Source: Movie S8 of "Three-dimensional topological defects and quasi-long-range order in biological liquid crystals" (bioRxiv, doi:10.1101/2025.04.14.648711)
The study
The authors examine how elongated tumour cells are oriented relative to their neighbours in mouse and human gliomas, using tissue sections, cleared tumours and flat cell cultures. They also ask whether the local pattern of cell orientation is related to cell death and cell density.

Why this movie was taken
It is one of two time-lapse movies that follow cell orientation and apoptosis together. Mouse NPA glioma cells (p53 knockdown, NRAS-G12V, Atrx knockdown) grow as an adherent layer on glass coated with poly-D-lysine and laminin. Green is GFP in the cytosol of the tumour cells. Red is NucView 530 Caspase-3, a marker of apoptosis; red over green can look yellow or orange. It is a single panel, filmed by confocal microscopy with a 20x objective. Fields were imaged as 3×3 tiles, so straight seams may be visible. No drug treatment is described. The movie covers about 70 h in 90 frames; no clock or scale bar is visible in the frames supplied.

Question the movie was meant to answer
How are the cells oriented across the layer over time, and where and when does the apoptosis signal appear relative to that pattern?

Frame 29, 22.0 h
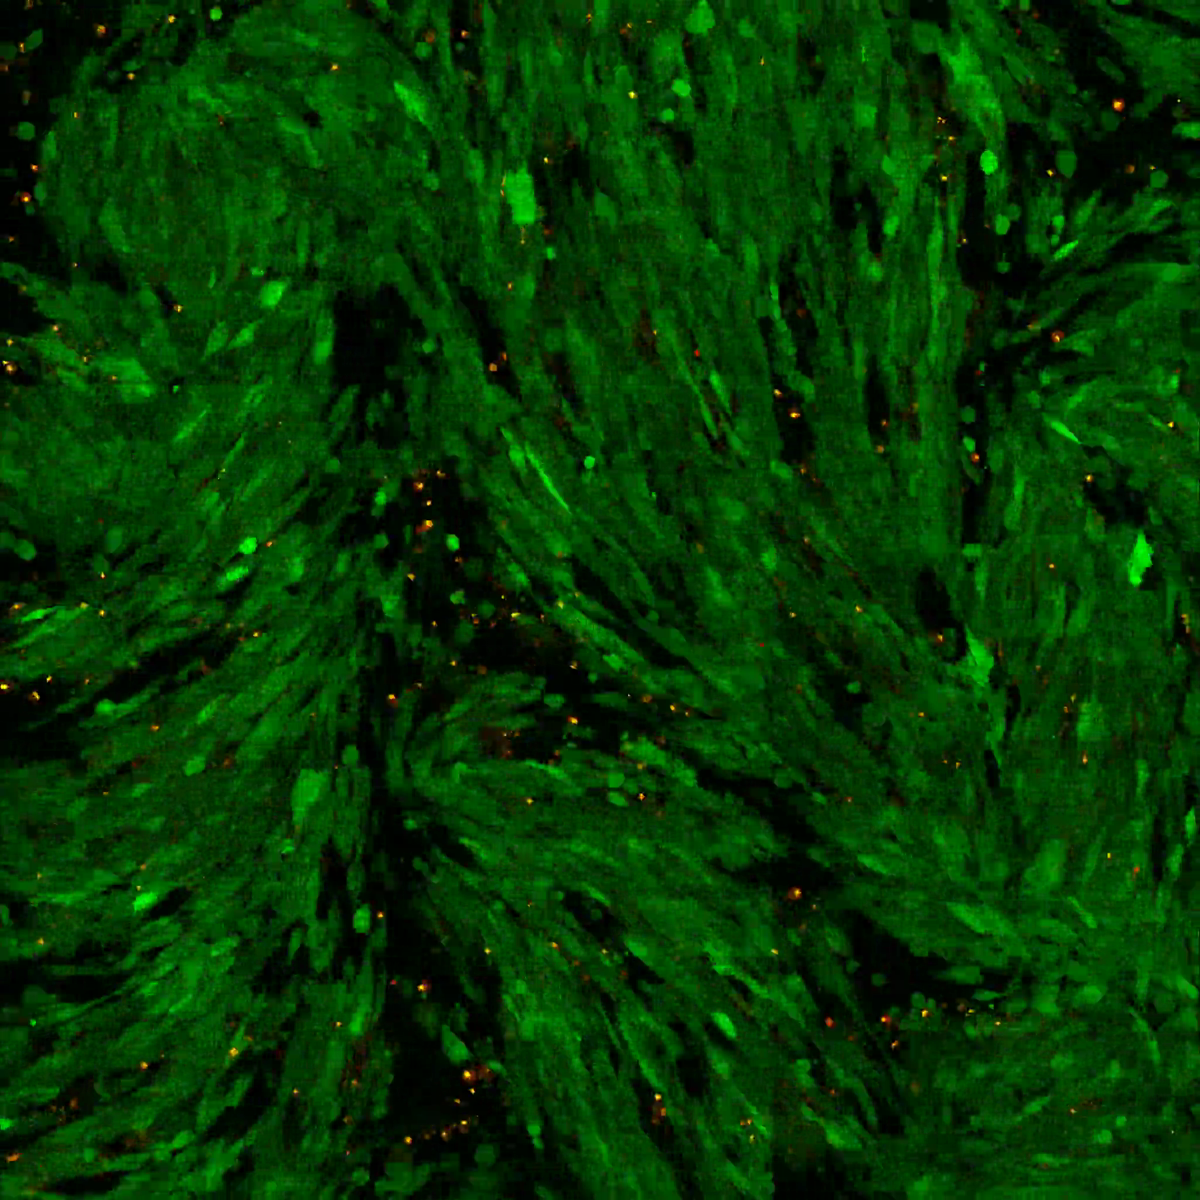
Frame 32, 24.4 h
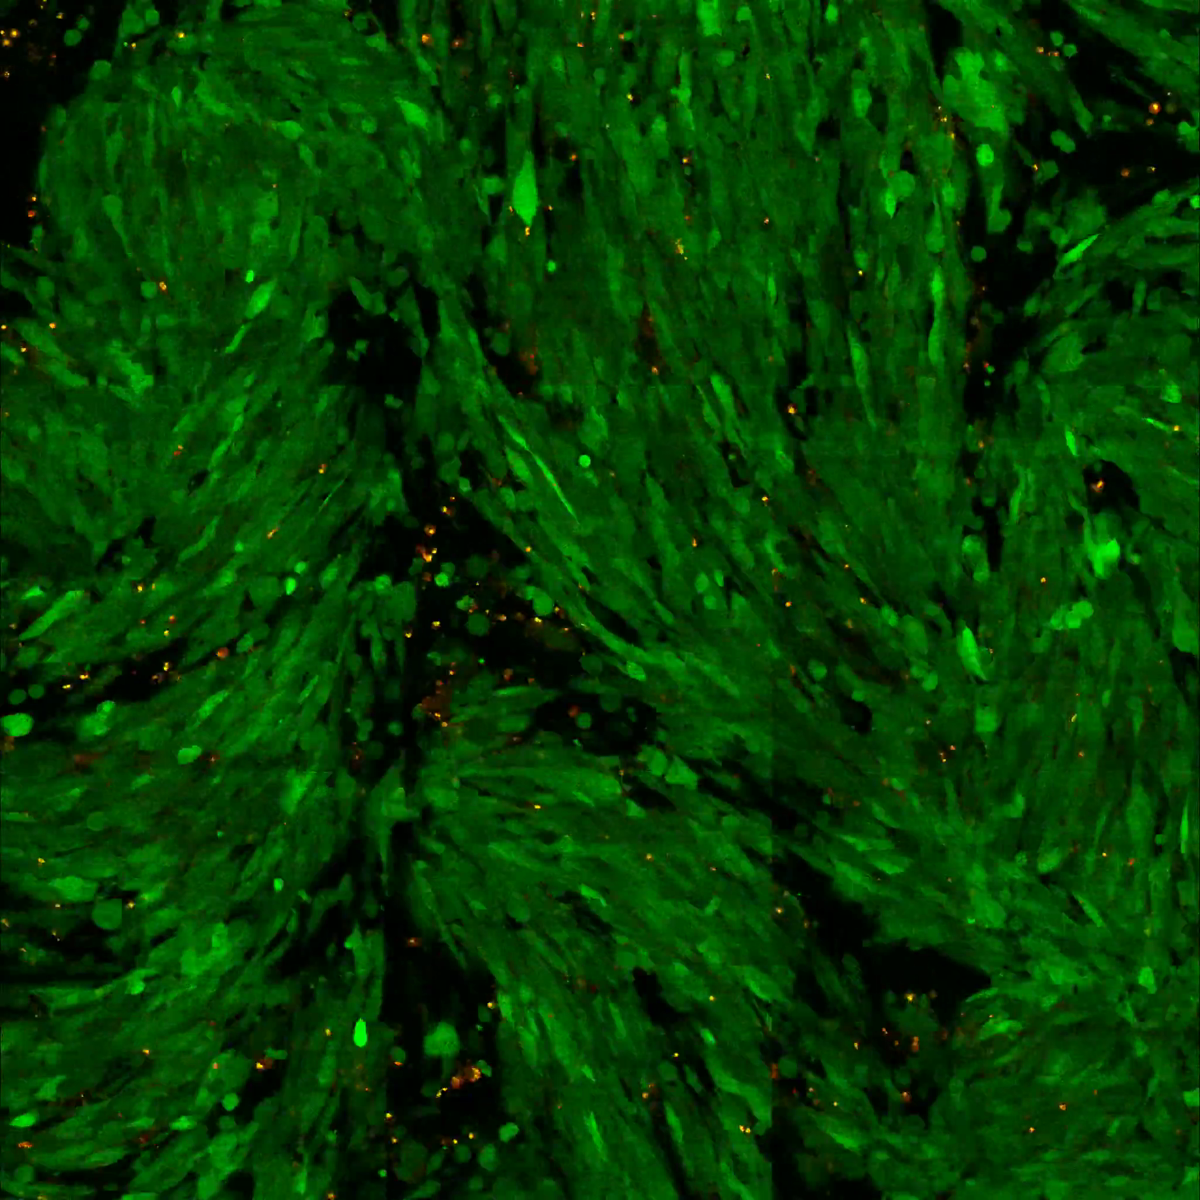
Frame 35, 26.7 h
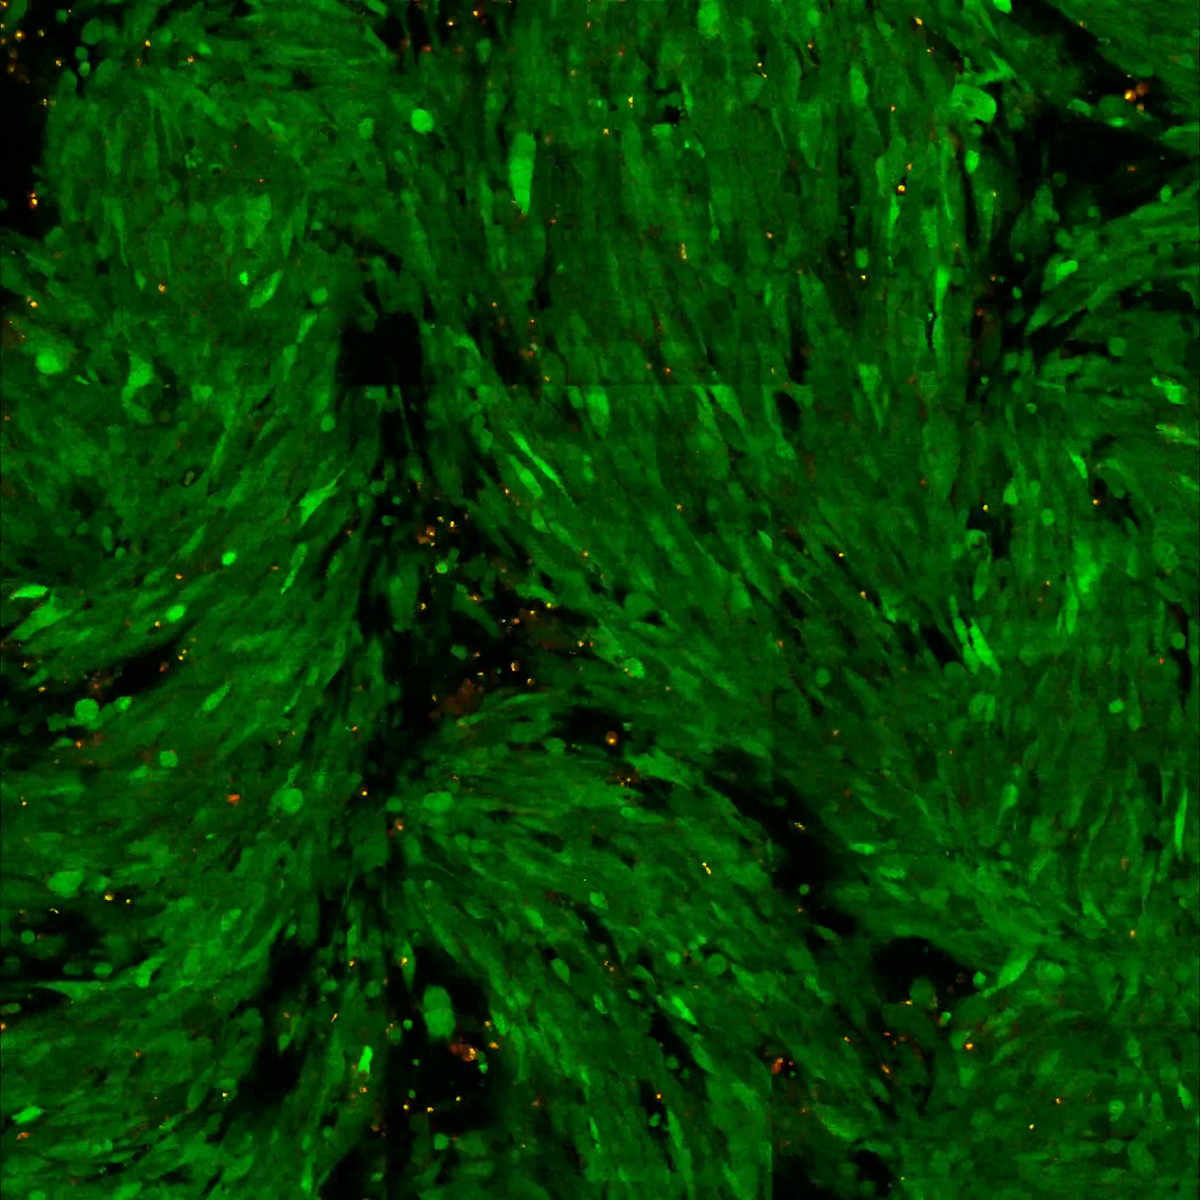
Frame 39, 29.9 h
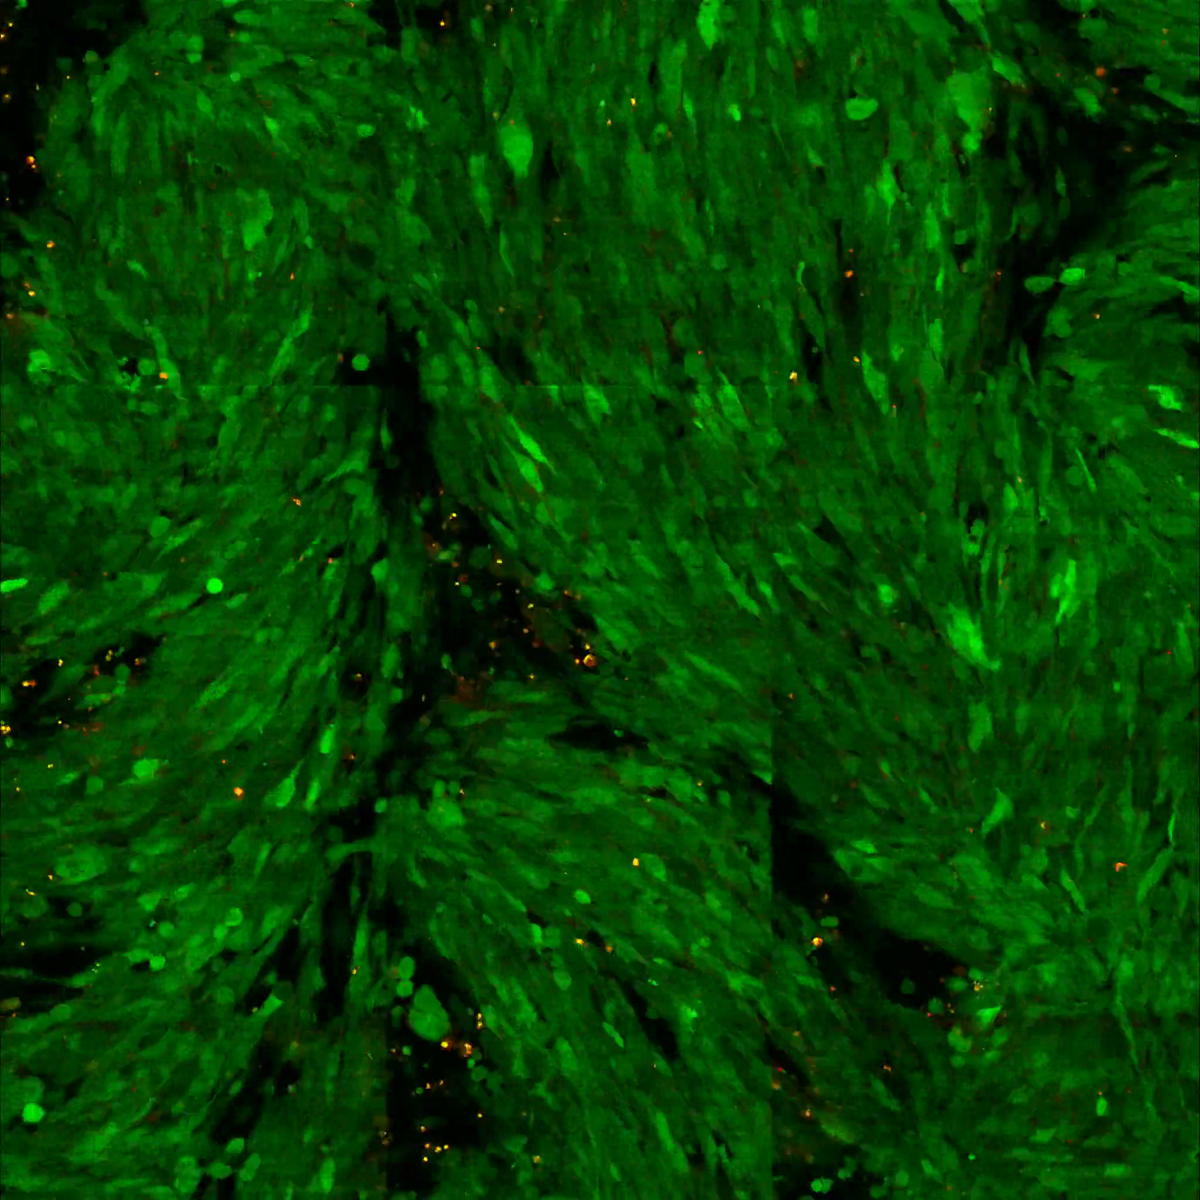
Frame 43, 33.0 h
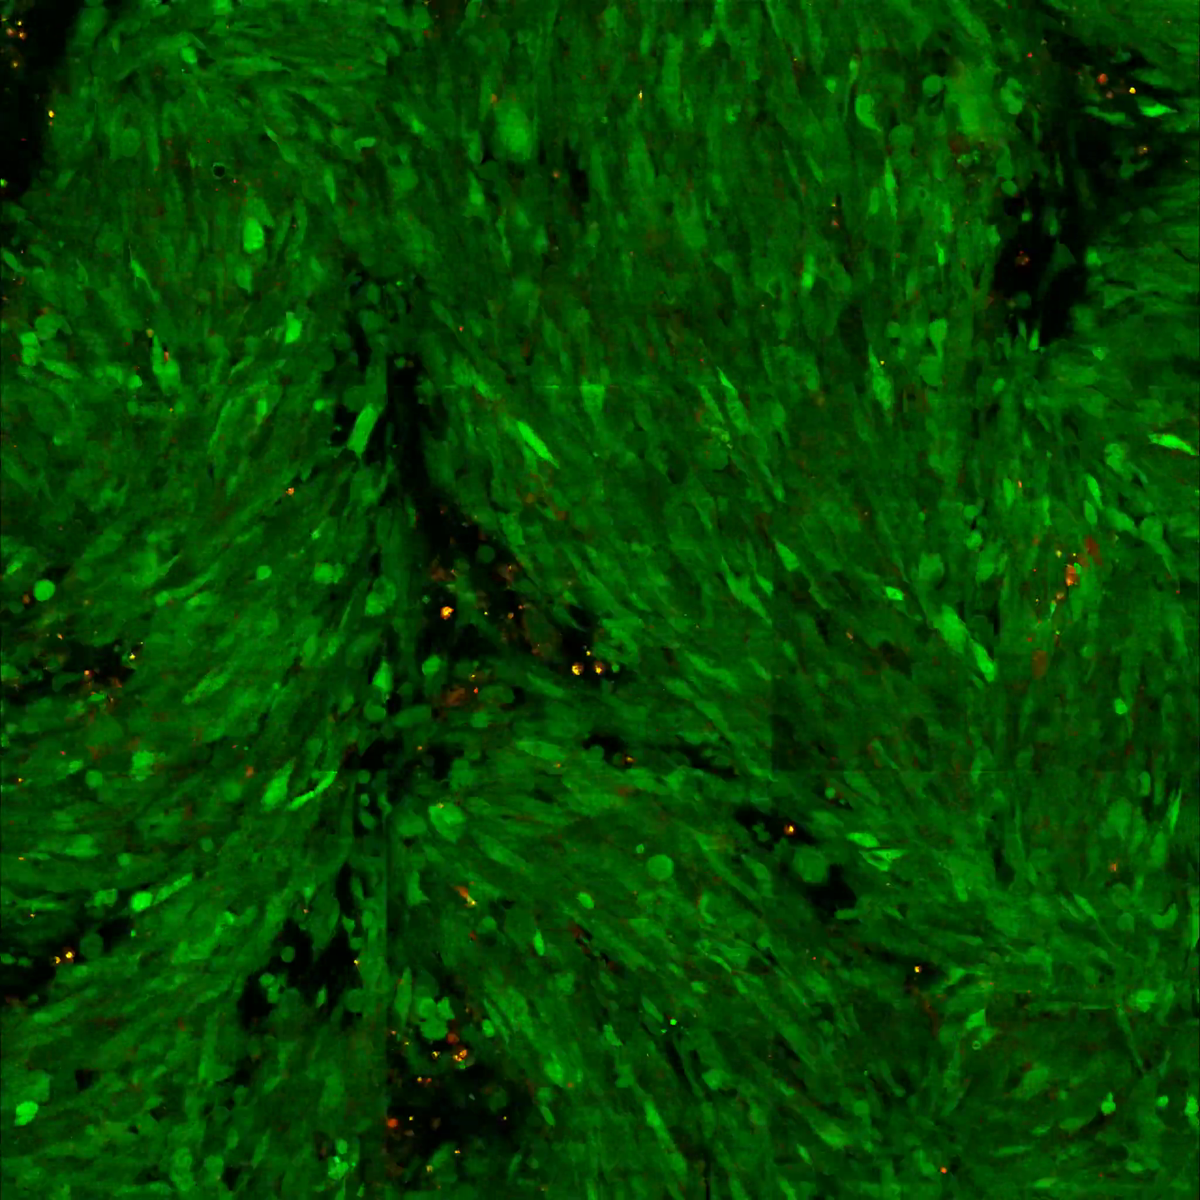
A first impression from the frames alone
The layer opens as a triangular void with three arms, matching the three-fold symmetry of a trefoil. Seen: between about 22 and 33 h the debris patch becomes roughly triangular. Its corners extend as clefts upward below the whorl, downward between band and fan, and obliquely along the right-hand stream; at times they nearly join. Cleft edges run mostly along the cells' long axes and gain little NucView as they advance. Inference: three streams pulling away from a trefoil core could open it at its corners, so that cracks follow the direction of cell alignment. This would make the defect's geometry a template for loss of cover, and mechanics a cause upstream of death.

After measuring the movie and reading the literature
Gaps at three-way cell junctions can grow three arms
Where three streams of aligned glioma cells meet, bare area is commoner along the three seams than between them at 22 of 30 such sites, and at the site described the seams were thin from the start, widened and then healed, but whether the streams pull apart or the opening causes death remains untested.

What is untested comes first: no measurement here shows why the gaps open, and the one available test of streams pulling apart found no special outflow at this core (77th percentile of random places).

The shape is real. Three curved streams of glioma cells meet at a trefoil, a -1/2 defect, present in the patch in all six frames examined between 0 and 33 h. Its radial axes, fixed from the first nine frames with gaps excluded, point at 2, 122 and 242 degrees. Bare area at 90-150 px later peaks near 15-30, 120-135 and 255-285 degrees and is nearly absent between. Of 130 elongated gaps, 83% lie within 30 degrees of the local cell direction.

Several parts of the account need correcting. The arms do not start at 22 h: at frame 1 they are 13% bare against 2% between, they reach 30-39% at frames 21-33 and heal to 9% by frame 49. This rides on a field-wide fall and recovery of cover. The arms are not poor in NucView, 18.5 against 5.3 per thousand pixels far away. The inner core is not three-fold. The long downward cleft passes a +1/2 defect and joins another trefoil's void, and straight cleft edges are tile seams; cutting out the seams keeps the effect.

Across four movies bare area favours the axes at 22 of 30 sites at 90-130 px. S7 is clear at every radius, S5 only within 60 px, and S6, almost without gaps, shows nothing. With axes fixed early, 9 of 12 sites in S7 and S8 show the later excess (sign test p 0.07), but only 7 of 12 show it at the start, so thin seams as forerunner hold at the named site, not in general. Void around -1/2 defects is two to four times that at +1/2 defects.

Order: the gap half-opens before apoptosis half-rises at 9 of 12 sites, ties at one and follows at two, including the named site. Death first is therefore what this site shows, against the reader's claim.

The best explanation is poor packing of rod-like cells at trefoils, exposed when the whole layer loses cover; packing is inferred. The paper reports lower density and more apoptosis at -1/2 defects and shows a three-cornered gap in Fig. 4Aii, without arm direction or time course in what I read. Myxococcus work states that -1/2 defects favour holes. This is a new case of a known kind. All imaged positions, faster frames and myosin inhibition would decide between pulling and packing.

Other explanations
1. Active streams pull away and crack the layer (about 20%). For: net outflow and holes at -1/2 defects in bacteria; void half-rise precedes NucView half-rise at 9 of 12 tracked -1/2 sites, 1 tie, 2 after. Against: velocimetry, which recovered an imposed shift exactly, gives outward 0.47 px/frame at this core, 77th percentile of random places, mixed signs by sector. It covers one core at 47 min per frame, so modest pulling is not excluded. Traction and myosin tests cannot be run here.
2. Death first, then void (about 12% as main cause). For: at the named site NucView half-rises at f17-19, void at f29-31. Against: the other order at 9 of 12. Debris can drift or collect, and the dye reports with a delay.
3. Tile seams or display (under 5% as whole cause; sharp cleft edges certainly are): seam exclusion leaves the effect.
4. Circularity, director read from void edges: void pixels excluded; axes fixed early still give 9 of 12 later, but only p 0.07.
5. Uneven seeding: cannot be excluded for gaps present at frame 1.

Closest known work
Nearest: PMC11754464 (opened), Myxococcus: states -1/2 defects give net outflux of cells and favour holes in the monolayer, citing earlier work. Same: holes at trefoils. Differs: bacteria, measured flow and traction; no three-armed shape or death in the passages read. Left as new: arm direction along the trefoil axes, its widening and healing in glioma cells, and timing against a death dye.
PMC13469578 (opened in passages): model and review of MDCK work; strain near defects nucleates holes that can heal, cells align along the border. Differs: epithelial model, separating +1/2 pairs.
PMC10019763 (opened in passages): myoblast bilayers at +1/2 defects, not voids at -1/2.
PMC7614076 (MDCK holes) could not be opened. A search did not find the neural progenitor defect study; it is only a remembered lead. PMC12247727 is the source preprint.

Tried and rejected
Came out against: streams pulling apart (no excess outflow at the one core tested); three-fold excess in S6 (none) and beyond 60 px in S5 (none); three-fold shape of the inner core in S8 (none); thin seams as a general forerunner (7 of 12); void before death at the named site (reverse order). My first timing count, 7 of 9 hand-picked sites, is replaced by all 12 tracked sites. Rejected as sole cause: drift, tile seams. Not possible here: traction, myosin inhibition, faster frames, the other imaged positions.

